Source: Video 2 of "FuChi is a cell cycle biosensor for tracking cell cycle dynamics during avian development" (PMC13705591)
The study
The authors build a fluorescent cell cycle reporter for chicken, compare it with an earlier reporter in cultured chicken cells, and make a transgenic chicken line carrying the new one.

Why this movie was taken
It shows the earlier reporter, H2B-Fucci(SA)2, stably integrated with piggyBac in DF1 cells, an immortalised chicken fibroblast line, with no drug treatment mentioned; a companion movie shows the new reporter. Single merged panel. Cyan: H2B-mCerulean, a histone fusion labelling nuclei and chromatin throughout the cycle. Magenta: mCherry-hCDT1(30/120), a human CDT1 fragment designed to accumulate in G1 and be degraded at the G1–S transition. Green: mVenus-hGMNN(1/110), a human geminin fragment designed to accumulate in S, G2 and M and be degraded before cytokinesis. Overlapping signals give mixed colours or white. Confocal imaging of cells on glass-bottom plates; z-stacks every 10 min. The printed clock runs from 290 to 2870 min in the usable frames. Scale bar 50 µm.

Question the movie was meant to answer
How do the three fluorescent signals change in individual chicken cells as they go through the cell cycle, and do they follow the reporter's intended pattern?

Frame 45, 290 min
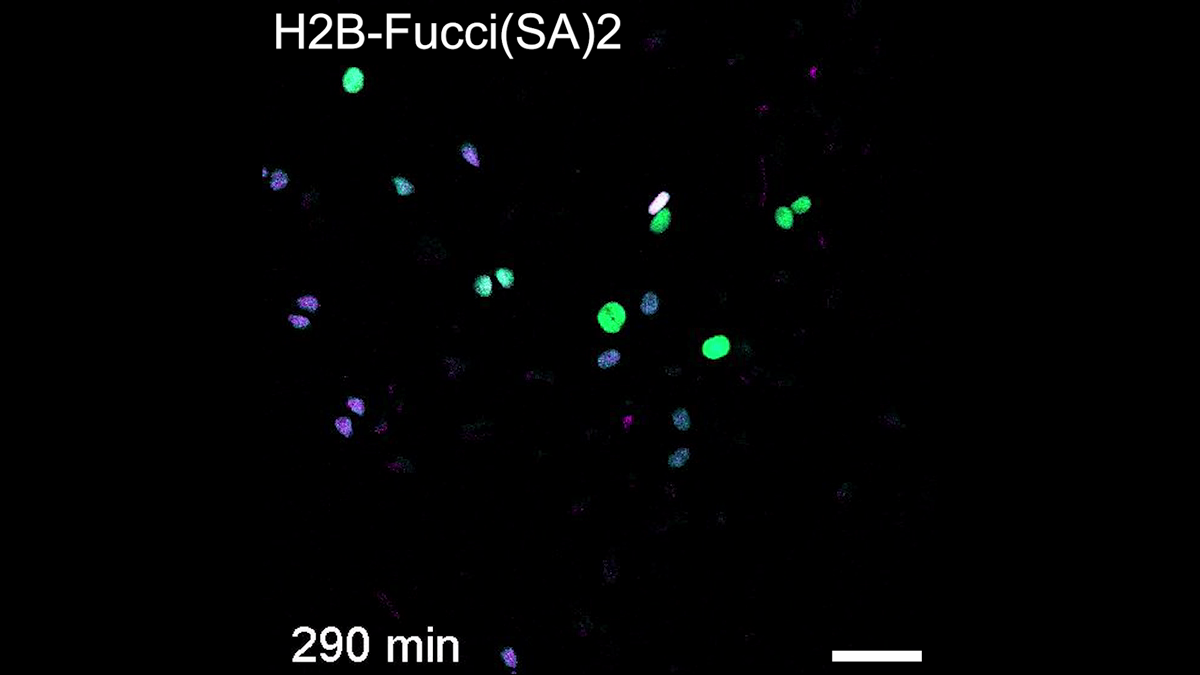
DF1 fibroblasts here are cycling without drug treatment, and each carries a readout of its own proteolysis. H2B-mCerulean marks chromatin throughout. The human CDT1 fragment should build up in G1, then be destroyed by SCF-Skp2 as S phase begins. The geminin fragment is a target of APC/C-Cdh1, so it should accumulate once that ligase is switched off near S entry, persist through G2 and be lost in mitosis. The movie tests whether chicken ligases handle these human degrons on schedule.

The population appears asynchronous. Several closely paired nuclei have matching signals, so they are probably recently divided sisters. Some pairs combine H2B with mCherry-CDT1, consistent with G1, while others carry mainly H2B with weaker CDT1, perhaps early G1 before the reporter has built up. Other pairs are already rich in mVenus-geminin, suggesting S phase. Two of the largest nuclei have intense geminin signal, as expected late in S or G2; dark patches inside one may be nucleoli.

One elongated nucleus is strong in all three reporters. It could be crossing G1–S, or failing to clear CDT1; only its later behaviour can tell. Brightness also varies widely between cells, probably in part from differing piggyBac insertions, so changes within a cell will be more informative than comparisons between cells.

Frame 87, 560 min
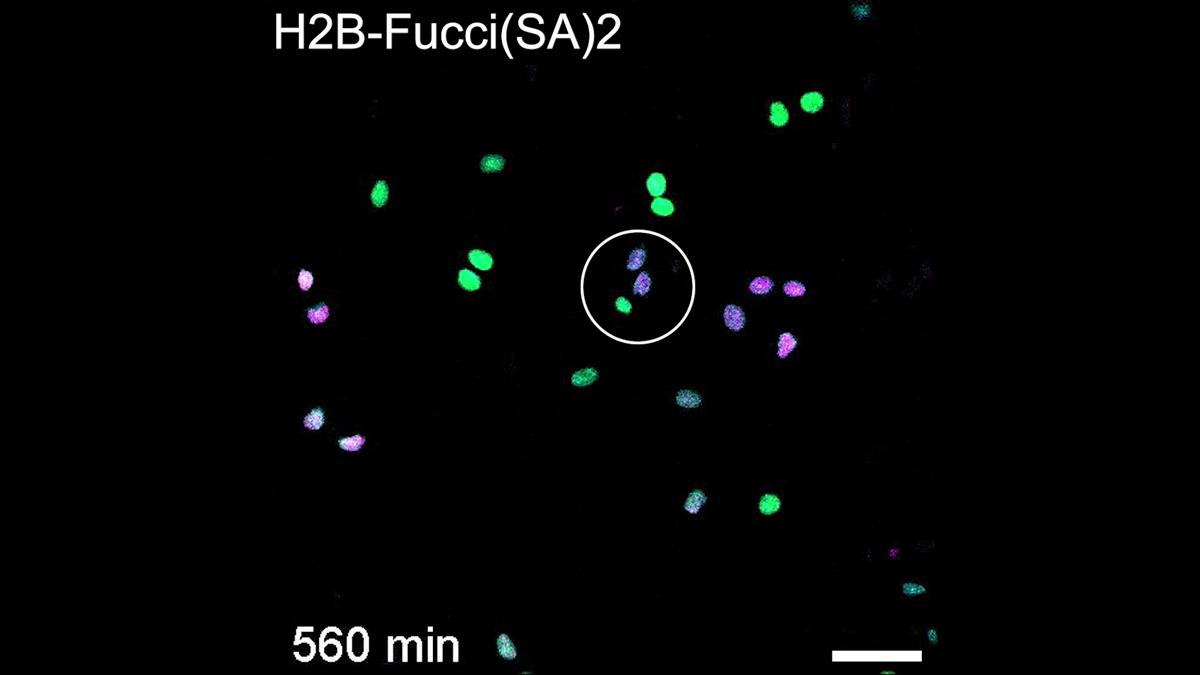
The two large geminin-rich nuclei were in late G2: both cells divide in this interval and lose geminin as they do. In the one outside the circle, the nuclear envelope has broken down by 320 min, and geminin fills the cytoplasm around condensed chromatin until 340. By 350 min the chromatin is in two masses and geminin is mostly gone, so the chicken APC/C probably destroys most of the human fragment within about ten minutes around anaphase. The circled cell follows: its envelope is down by 370 min, it holds a plate at 390 and its chromatin has split by 410. Its daughters begin with almost only H2B, then accumulate CDT1 by 560 min, as expected in G1.

Entry into S is less abrupt. The triple-bright nucleus was crossing G1–S: it loses CDT1 over several hours while geminin stays high, suggesting slow or incomplete clearance. Pairs farther left also gain geminin while retaining CDT1. Contrary to my earlier guess, weak CDT1 need not mean early G1: the circled daughters' neighbour, and probably its sister, became geminin-positive without a strong CDT1 phase.

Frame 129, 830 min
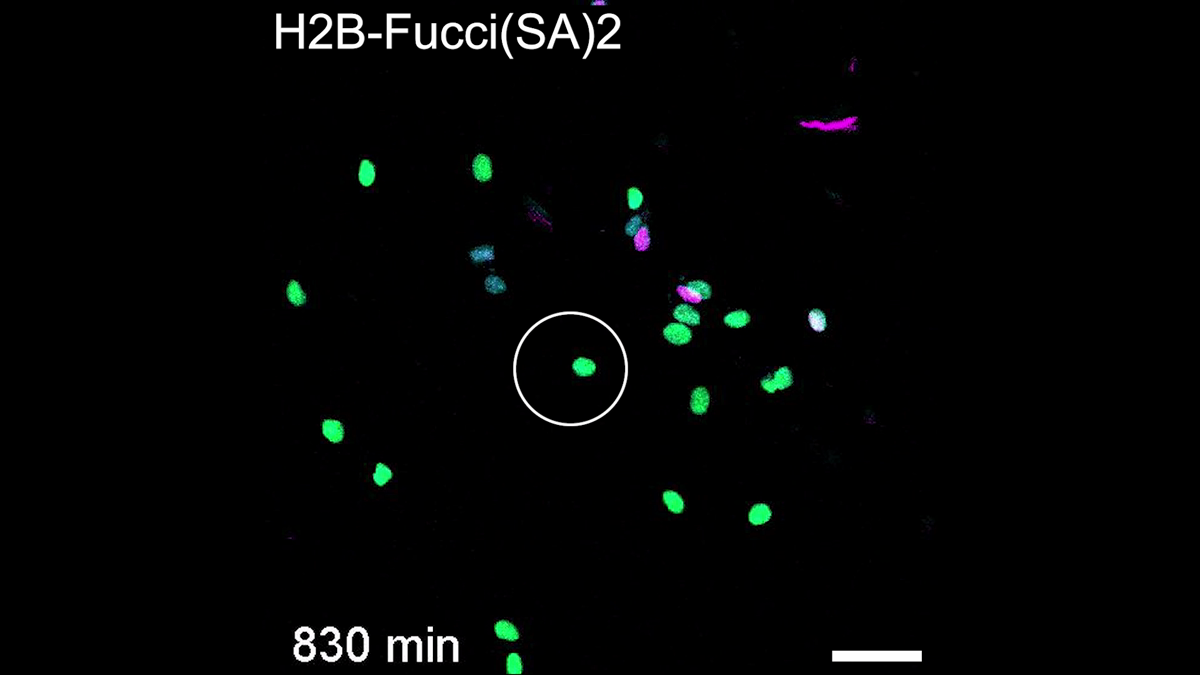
Most G1 cells cross into S phase over this interval, so the population is now mainly geminin-rich. In the left-hand and right-hand groups, nuclei first add geminin on top of CDT1, then dim CDT1 over roughly two to three hours, leaving geminin dominant. This fits APC/C-Cdh1 switching off before SCF-Skp2 has cleared the CDT1 fragment. Clearance therefore looks slow rather than incomplete in most cells, though one right-hand nucleus still carries both reporters at 830 min.

Exit from mitosis is faster, and one mitosis looks abnormal. The tight geminin-rich pair left of centre, two nuclei until 740 min, becomes a single rounded cell about 22 µm across by 750, so it was probably one binucleate cell. Geminin fills its cytoplasm around one irregular chromatin mass until 770; by 780 the chromatin is separating and little geminin remains, so APC/C again acts within about ten minutes. Three or four small H2B-only masses are visible by 800–820 min, which suggests a multipolar division, although only two re-formed nuclei are in view at 830. In other cells, binucleate cells carry doubled centrosomes and can build multipolar spindles (PMC3208627). Another cell, near the centre, loses geminin between 770 and 800 min. Nearby CDT1-rich, geminin-poor nuclei are probably in G1.

The newly circled cell keeps accumulating geminin without dividing, consistent with S or G2.

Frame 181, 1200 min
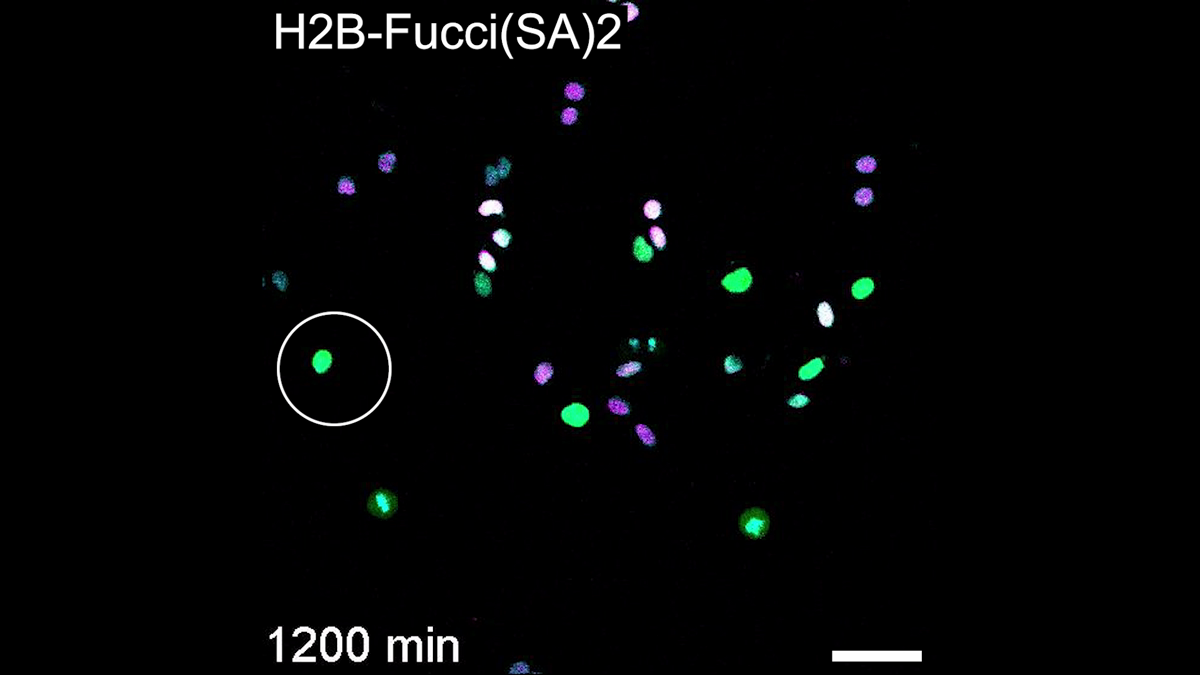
A wave of mitosis moves much of the geminin-rich population into G1. The previously circled cell has divided by 880 min, leaving two H2B-only nuclei that accumulate CDT1 by 1030–1090 min. Compact daughter pairs at 1000 min follow the same course, with clear CDT1 about three hours later, so the fragment needs time to rebuild once synthesis outpaces degradation.

Mitosis now resolves more finely. In the lower-right cell, geminin leaves the nucleus between 1180 and 1190 min as the envelope breaks down, and the cell rounds up by 1200 min. In a central cell, geminin still fills the cytoplasm at 1190 min but is almost gone ten minutes later, when chromatin has separated, so APC/C-driven destruction again fits within one ten-minute step.

Entry into S remains gradual and uneven. In the left-hand cluster, four nuclei that probably descend from the binucleate cell all carry CDT1 by 940 min, about 160 min after its chromatin separated. Three then gain geminin from about 1080 min while keeping strong CDT1; the fourth loses its CDT1 between about 1040 and 1070 min, before much geminin has accumulated, so nuclei from one division need not switch alike. The right-hand double-positive nucleus from 830 min probably cleared CDT1, supporting delayed clearance.

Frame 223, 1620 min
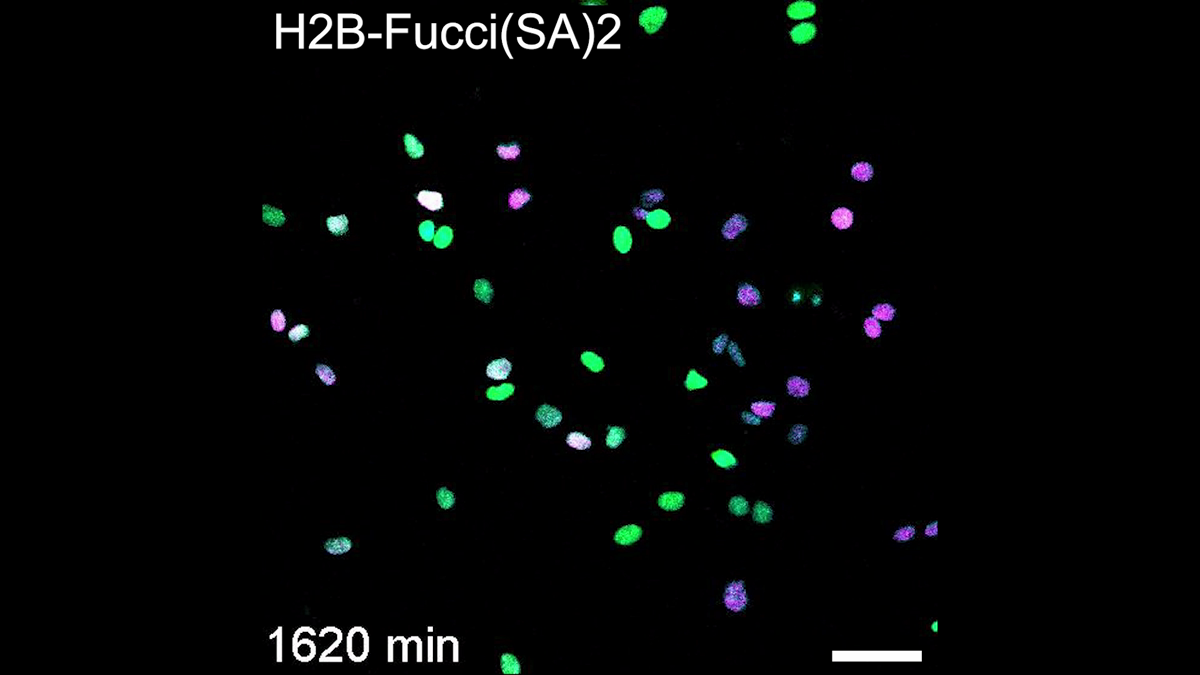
G1 length now emerges as the most variable part of the cycle. The circled cell is separating its chromatin at 1270 min, and its daughters hold only H2B at 1340 min and show CDT1 by 1410 min, so rebuilding can take closer to two hours than three. Daughters of the lower-left mitotic cell go from CDT1-positive to geminin-rich within about six hours of division, one sister ahead of the other. By contrast, the upper-right pair stays CDT1-positive and geminin-poor throughout, probably waiting for the G1–S commitment that would switch off APC/C-Cdh1.

Daughters of the lower-right cell gain geminin with little CDT1 ever visible, so this clone probably expresses that fragment weakly, leaving its G1 poorly marked.

CDT1 clearance varies too. Most of the left-hand cluster is geminin-dominant by 1340 min, but one nucleus keeps both fragments strongly for all seven hours. My earlier two-to-three-hour estimate therefore does not hold for every cell; high expression outpacing SCF-Skp2 is one possible explanation.

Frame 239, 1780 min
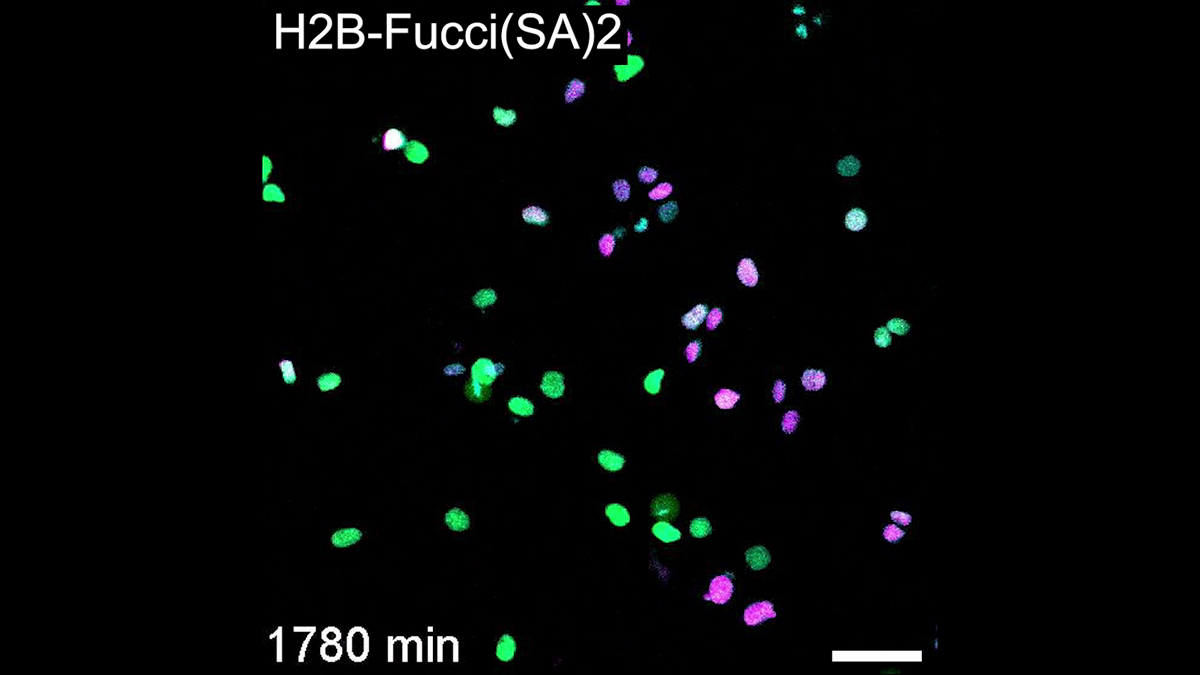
The G1–S switch now comes to cells that had been waiting, but the upper-right sisters, CDT1-rich at 1620 min, part company. One gains geminin strongly while still keeping some CDT1 at 1780 min; the other loses visible CDT1 by about 1710 min yet gains only a trace of geminin, so falling CDT1 alone does not establish S entry. The tight pair below them shifts from CDT1 to geminin mostly between 1700 and 1780 min, and a central double-positive nucleus clears CDT1 by about 1730 min. Clearance can therefore take under two hours, faster than my earlier estimate. A left-hand nucleus, probably the persistent one, still holds both fragments.

Mitosis separates geminin's redistribution from its destruction. Two rounded cells at 1780 min hold bar-like chromatin, probably metaphase plates, with geminin still spread through the cytoplasm, so envelope breakdown alone does not remove it; loss probably follows APC/C activation near anaphase. A central cell runs from geminin leakage at 1670 min to two H2B-only masses by 1710. The touching geminin-rich nuclei at top right share one cell: geminin forms a common rim around both at 1750 min, a single rounded cell about 24 µm across holds one chromatin mass at 1760–1770, and at least three H2B-only masses separate at 1780. This binucleate cell probably used a multipolar spindle. A touching left-hand pair likewise becomes one rounded cell by 1680 min, then leaves view after 1700, so its outcome is unknown.

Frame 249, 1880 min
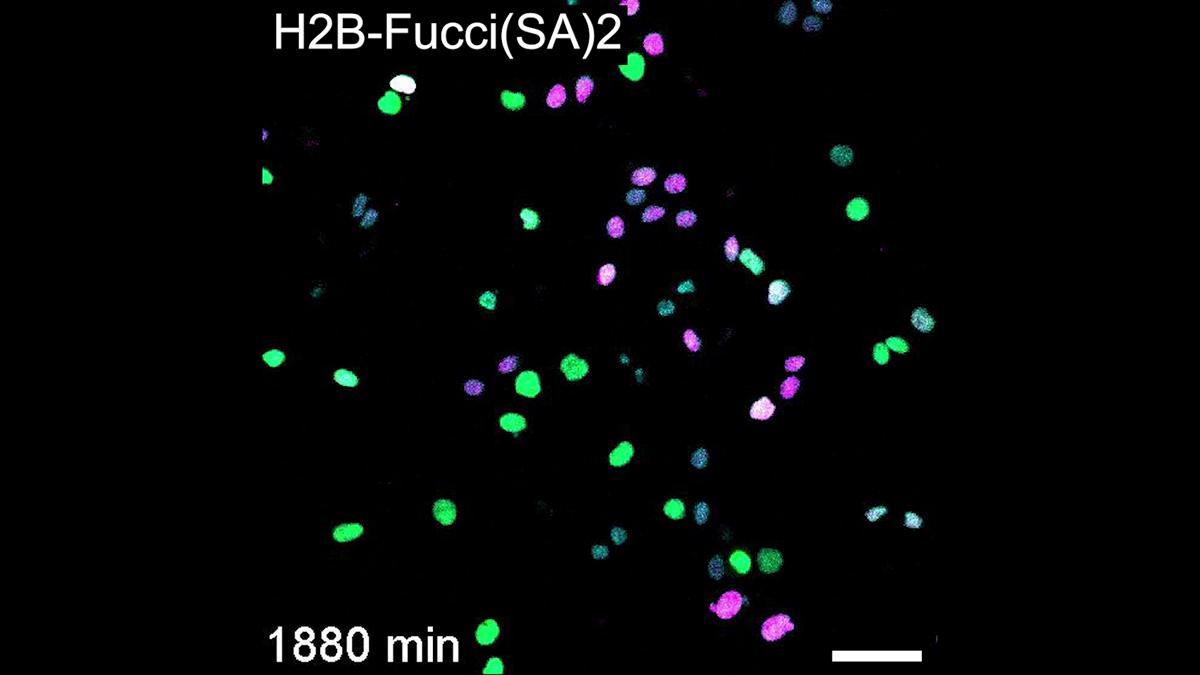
The mitotic wave continues, again placing geminin destruction near chromosome separation. In the lower-centre cell, geminin is nuclear at 1810 min and spread around condensed chromatin at 1830; by 1850 the chromatin has split and little geminin remains. The kidney-shaped nucleus follows: its cell holds cytoplasmic geminin at 1850 and 1860 min, and compact H2B-only masses lie nearby at 1880. The two metaphase cells have also probably divided, although rounded cells shift position enough to make some parentage uncertain. This fits APC/C-Cdc20 starting destruction around anaphase, with APC/C-Cdh1 then keeping geminin low in G1.

Other cells enter S. A CDT1-rich right-hand nucleus and the lower-right pair gain geminin as CDT1 fades, while an upper-left-central nucleus becomes geminin-dominant by 1830 min. The upper-left double-positive nucleus still holds both fragments strongly. Two large, lobed lower nuclei stay CDT1-rich, consistent with prolonged G1 or possibly arrest.

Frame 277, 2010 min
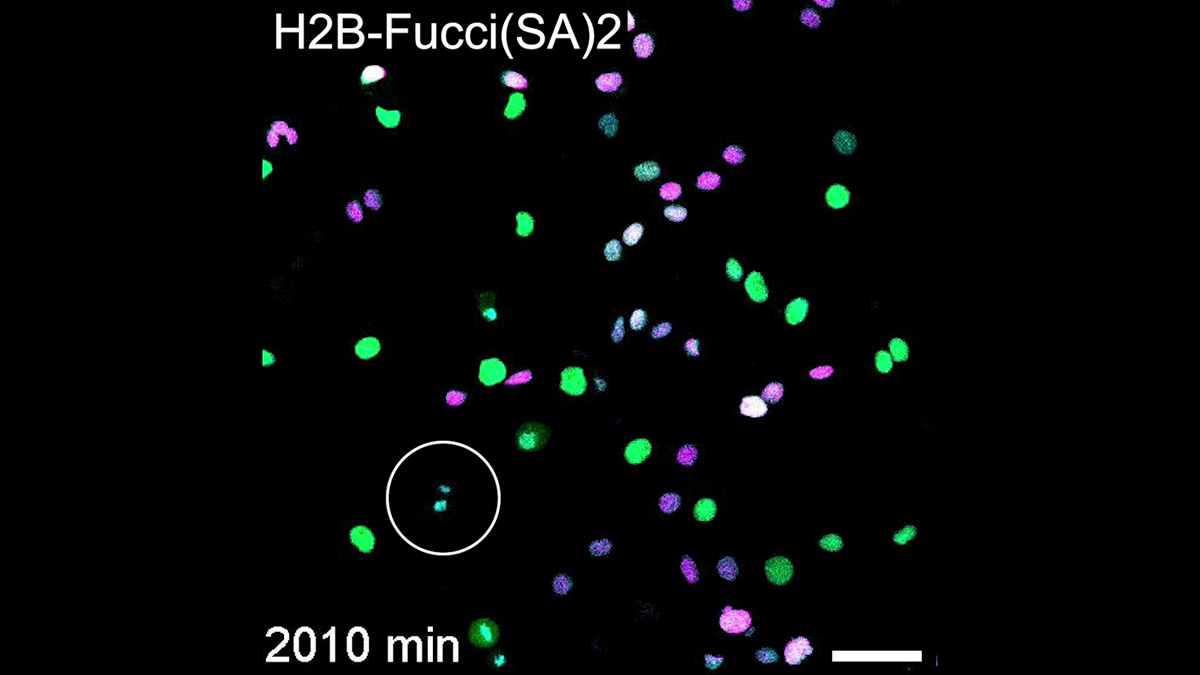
Cells keep leaving mitosis into G1 while others commit to S phase. The circled cell still holds nuclear geminin at 1970 min, releases it by 1980, and by 2010 min has two compact H2B masses with almost no geminin, so envelope breakdown, chromosome separation and geminin destruction all fit within 40 minutes. An upper-central cell again shows plate-like chromatin within cytoplasmic geminin at 1950 and 1960 min. One central-left cell does not follow: its geminin leaves the nucleus by 1890 min, but its compact chromatin still sits at the edge of faint geminin at 2010, unseparated after about two hours, suggesting mitotic delay or cell death.

Earlier H2B-only nuclei, including the upper-left and lower-central pairs, gain CDT1 by 2010 min, as expected in G1. A right-hand nucleus crosses G1–S, carrying both fragments at 1930 min and mainly geminin by 2010 min. The persistent upper-left nucleus still holds both. Both lobed lower nuclei gain geminin over this interval while staying CDT1-rich, which weakens the case for arrest and fits a slow G1–S transition.

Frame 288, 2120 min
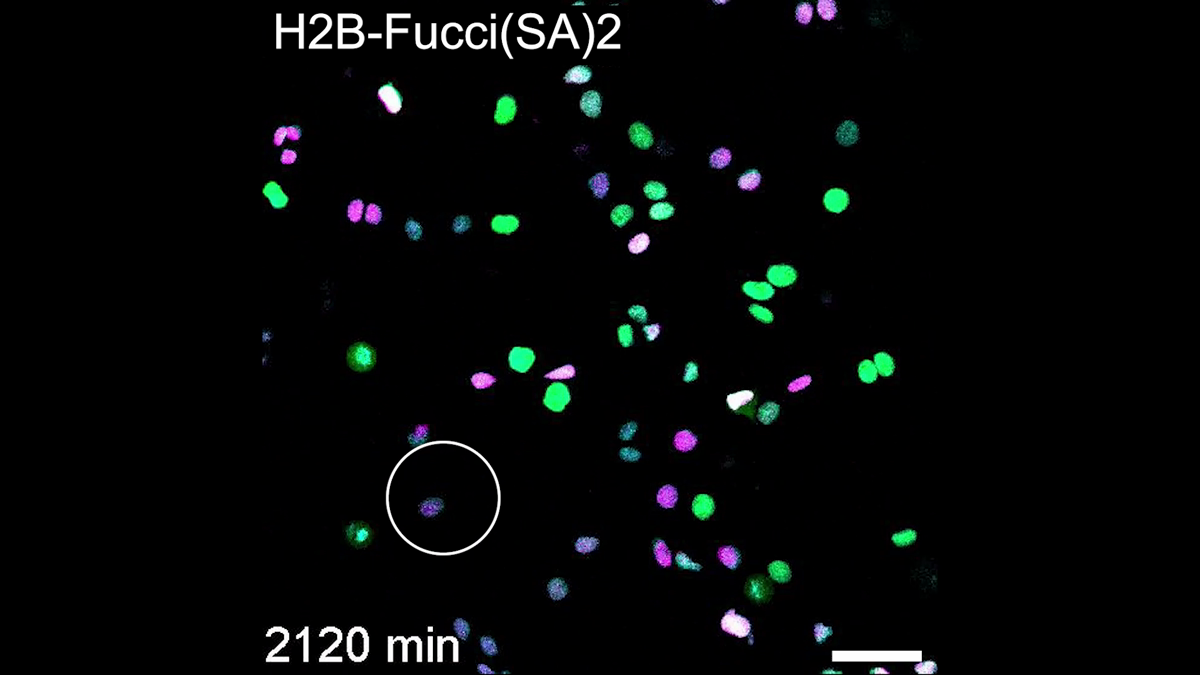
A near-synchronous group of central cells crosses G1–S. Around the centre, nuclei carrying mixed CDT1 and geminin at 2010 min become mainly geminin-positive by about 2080–2120 min, consistent with APC/C-Cdh1 staying off while SCF-Skp2 clears CDT1. They are probably close relatives, but the CDT1-rich cell among them clears nothing visible, so timing remains cell-autonomous. The larger lobed lower nucleus also looks richer in geminin, further weakening the case for arrest; the upper-left nucleus still holds both fragments.

Mitosis again ties geminin loss to anaphase: a central cell holds a metaphase-like plate in geminin-filled cytoplasm at 2070 and 2080 min, then becomes two H2B-only masses by 2100 min. At least three more cells, two on the left and one at lower right, have released geminin from the nucleus by 2120 min.

The circled daughters show faint CDT1 within about 100 min, although one has probably migrated out. The stalled central-left cell instead looks dead: its chromatin shrinks to a small ball by 2030–2050 min, then blurs and fades by 2080 without separating. An H2B-only pair appears nearby at 2060 min while that remnant is still visible, so the pair came from another cell. A large double-positive nucleus right of centre also begins to spill faint geminin into its cytoplasm from 2090 min without condensing, perhaps losing its integrity.

